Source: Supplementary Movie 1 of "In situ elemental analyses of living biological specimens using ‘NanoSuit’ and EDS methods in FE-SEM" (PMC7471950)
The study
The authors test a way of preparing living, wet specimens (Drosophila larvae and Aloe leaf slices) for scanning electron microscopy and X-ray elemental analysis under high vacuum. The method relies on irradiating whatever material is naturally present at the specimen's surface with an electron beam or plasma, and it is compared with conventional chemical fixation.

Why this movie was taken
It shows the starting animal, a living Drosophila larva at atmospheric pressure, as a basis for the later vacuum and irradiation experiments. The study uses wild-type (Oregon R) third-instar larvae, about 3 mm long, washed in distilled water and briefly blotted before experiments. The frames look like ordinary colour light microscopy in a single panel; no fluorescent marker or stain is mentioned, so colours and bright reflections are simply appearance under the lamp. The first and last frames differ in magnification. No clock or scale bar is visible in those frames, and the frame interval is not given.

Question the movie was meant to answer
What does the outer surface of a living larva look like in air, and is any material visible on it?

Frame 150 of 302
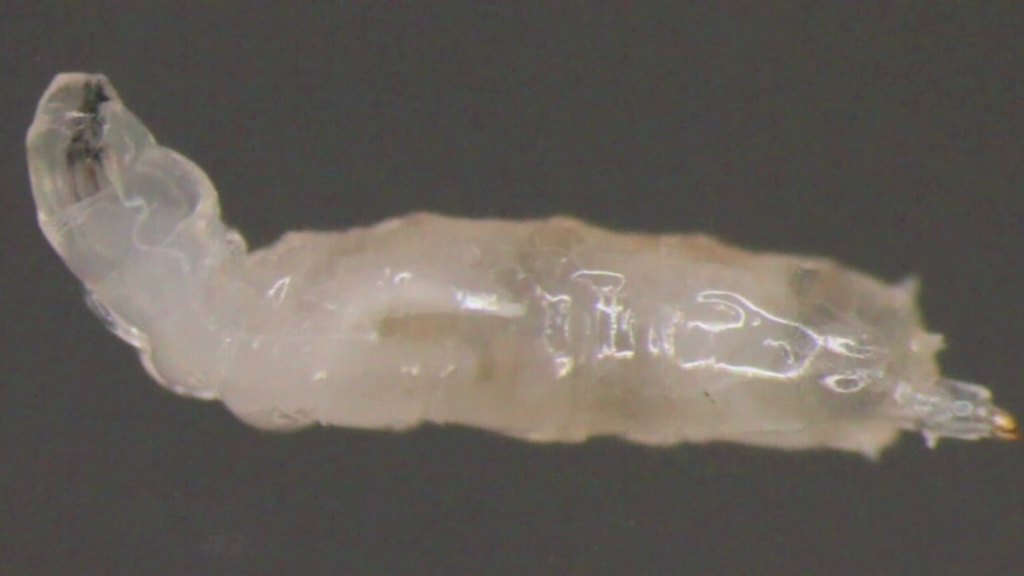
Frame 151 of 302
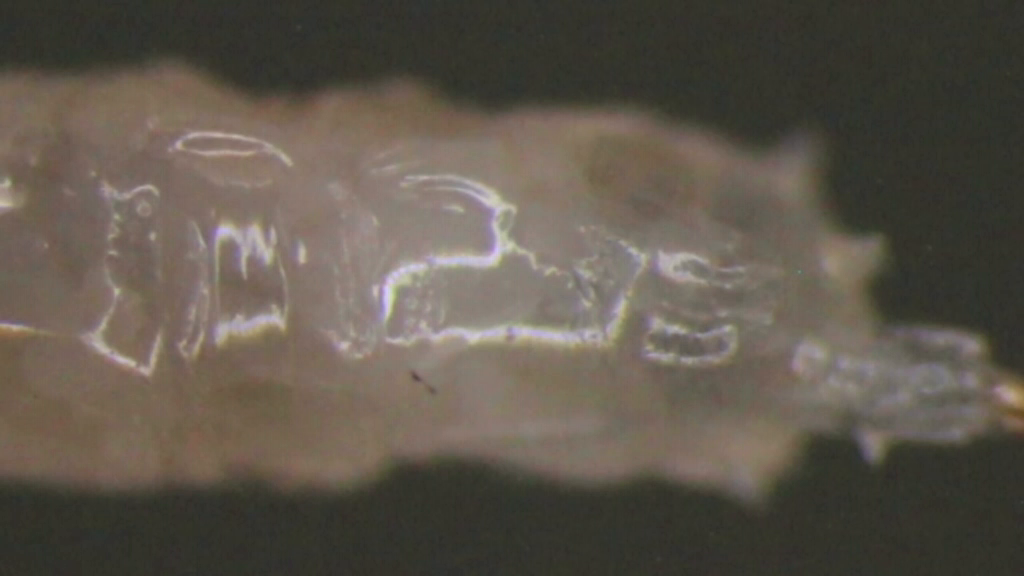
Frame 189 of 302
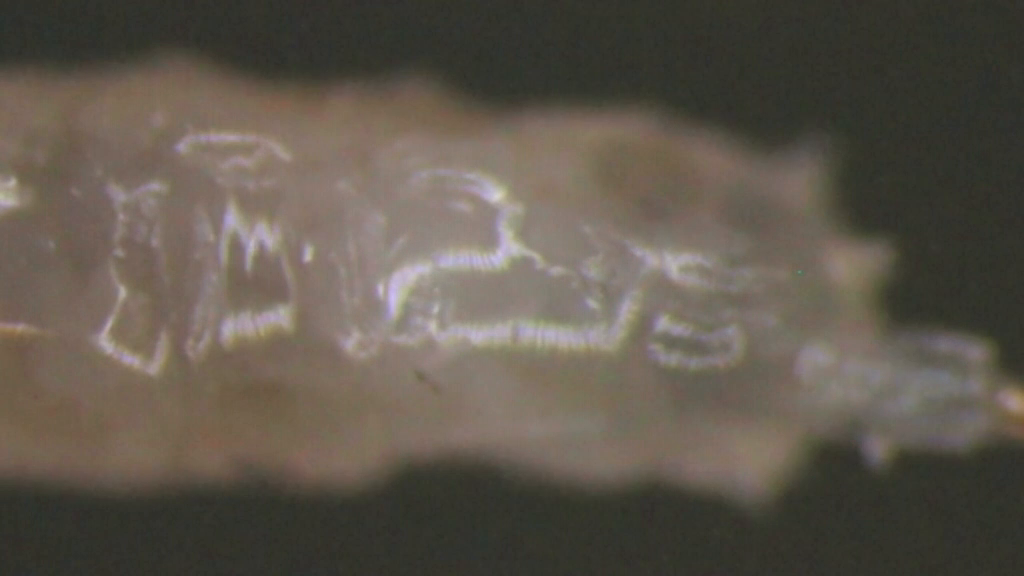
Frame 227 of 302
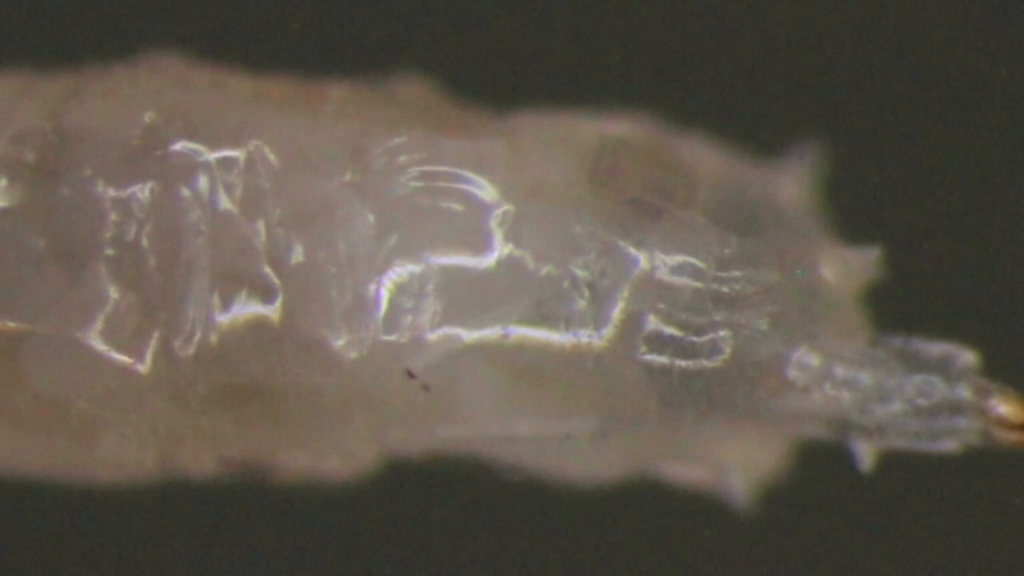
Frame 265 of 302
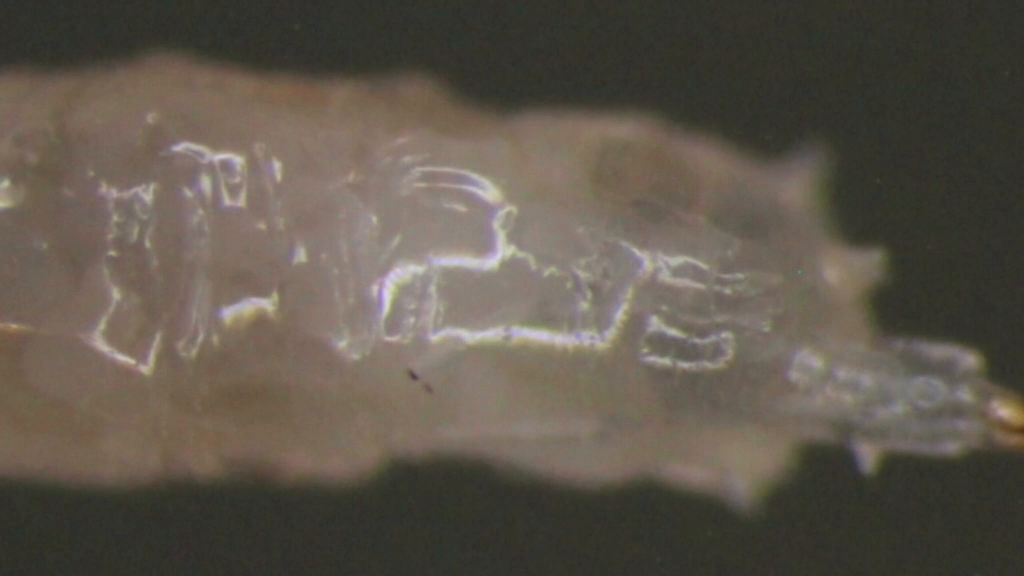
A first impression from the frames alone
One segment's surface reflection is rebuilt and lost while its tailward neighbour hardly changes. Seen: the zigzag peak rises by frame 189, joins the oval glint by about 198 to 207, the inner peaks merge, the headward edge breaks, and a slanting edge sweeps tailward and is gone by about 241. The pattern does not return. Inference: a thin liquid film bounded by segment borders ruptured and retracted, so the coat may behave as separate segment-sized compartments instead of one continuous sheet. The early joining of two outlines means surface slope between them changed before the edge swept, as a thinning film could do. The natural coat, rinse water or a mixture all fit, and a lasting cuticle dimple is not excluded.

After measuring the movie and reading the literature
Wet-looking sheen breaks up on one larval segment
On one living fruit-fly larva in air, the outlined shiny patch on one segment slowly changed shape, suddenly lost its head-side edge and was swept away tailward while the body beneath stayed nearly still; a thin liquid coat pulling back is the likeliest cause, but a relaxing dent in the skin is not excluded.

One thing should be said first: nothing in this movie tests whether the changing layer is liquid. The one pixel test available, a lasting wet-to-dry brightness change, came out against it.

What is seen is solid. On one living larva, the outlined reflection on one rear segment changes slowly from about frame 186, joins the oval glint by 198-207, and the segment's end glints close by roughly 20%. At frame 214 the headward edge breaks in one step, 28 robust deviations above its usual change, with no matching event next door or in plain cuticle. A ragged edge then moves tailward from x 242 to 267 by frame 222, stalls and fades by about 240. It does not return. This is one sudden break in one animal, in one of four compartments checked.

Artefacts do not explain it. The only cut is at 150/151. Focus drifts, but frames 155 and 298 have similar focus: the event box correlates 0.21 between them while the tailward compartment keeps 0.95. Landmarks beside the box move together within half a pixel, so the segment did not measurably shorten.

The "neighbour hardly changes" part needs narrowing. The oval and adjoining band changed too. In the first clip the tailward neighbour lost its own headward wall between about frames 49 and 79, gradually and with no change in its interior brightness, while several other reflections also altered. So edge loss is not unique to one segment, but the sudden break is not repeated.

A thin coat pulling back is the best explanation (about 55%), because the front is ragged, moves, stalls and leaves remnants. A dip in the skin or in a gel-like coat flattening out is close behind (about 33%): it would merge two lamp outlines and leave no lasting brightness change, as measured. Separate segment-sized compartments are an inference, not a result.

The paper uses the movie only to show that larvae carry natural surface material. They were washed and briefly blotted, so rinse water is a plain alternative. Its light image of a living larva, Figure 3a, shows compact glare spots and no such outlines; Figures 1 and 2 show electron microscopy and extracted films. The nearest related work opened shows water films guided by sutures on flat bugs. What remains new is a single time course, of modest interest until height is measured on washed, unwashed and dried larvae.

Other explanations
1. A dimple in the cuticle or in a gel-like coat flattening or snapping out, about 33%. For: closed outlines may be images of a ring-shaped lamp on bulging surfaces (inference, lamp not described); two outlines merging to leave one pair of end glints (y 154 and 305) is what a vanishing dip would give; the missing lasting brightness change also fits it. Against: the ragged front with remnants, and no shift of border landmarks along the body. Height and sideways shape were not measured.

2. Muscle contraction or body rotation moving the reflection, about 9%. For: the animal drifts, the spiracles by up to about 9 px vertically. Against: neighbouring reflections keep their shape.

3. Focus, compression or splice artefact, about 3%. Against: the only cut is at 150/151, the break is local, plain cuticle is quiet at 214, and ends of similar focus still differ.

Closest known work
Nearest opened: PMC7471950, the source. Same movie and coat; it does not report the break-up in the passages read.

PMC5576082 (opened, passages): water spreads as a film over an adult flat bug and runs along sutures at segment borders. Same idea of borders guiding a film; it concerns wetting, not loss.

PMC9095807 (opened, passages): review of the coat and its hardening on Drosophila larvae; no coat dynamics in light microscopy in the passages read.

PMC3827240 (opened, passages): artificial coats on mosquito larvae.

PMC9958210 (opened, passages): larvae in lubricated tubes.

PMC5040479 (abstract opening only): dewetting of a film as general physics.

Takaku et al. 2013, the original coat report, was not returned by search and not read.

Left as new: one time course of a reflection outline breaking and retracting on one living fly larva.

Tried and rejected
Lasting wet-to-dry brightness change: not found.

A second sudden rupture in clip 1: not found. The wall fades over about 30 frames, with largest one-frame drops of about 3 grey levels, and the interior stays at 167-169.

Sharp "one compartment changes, the rest do not" in clip 1: rejected. From frame 5 to 147 the tailward compartment falls to 0.71, the rear fork to 0.50, the headward one to 0.80 and the oval to 0.83. That spread suggests a general change of pose or surface.

Outline-area segmentation leaked and was discarded; the edge-contrast trace was confused by the adjacent band after frame 215. No physical speed is given because there is no scale or frame interval.

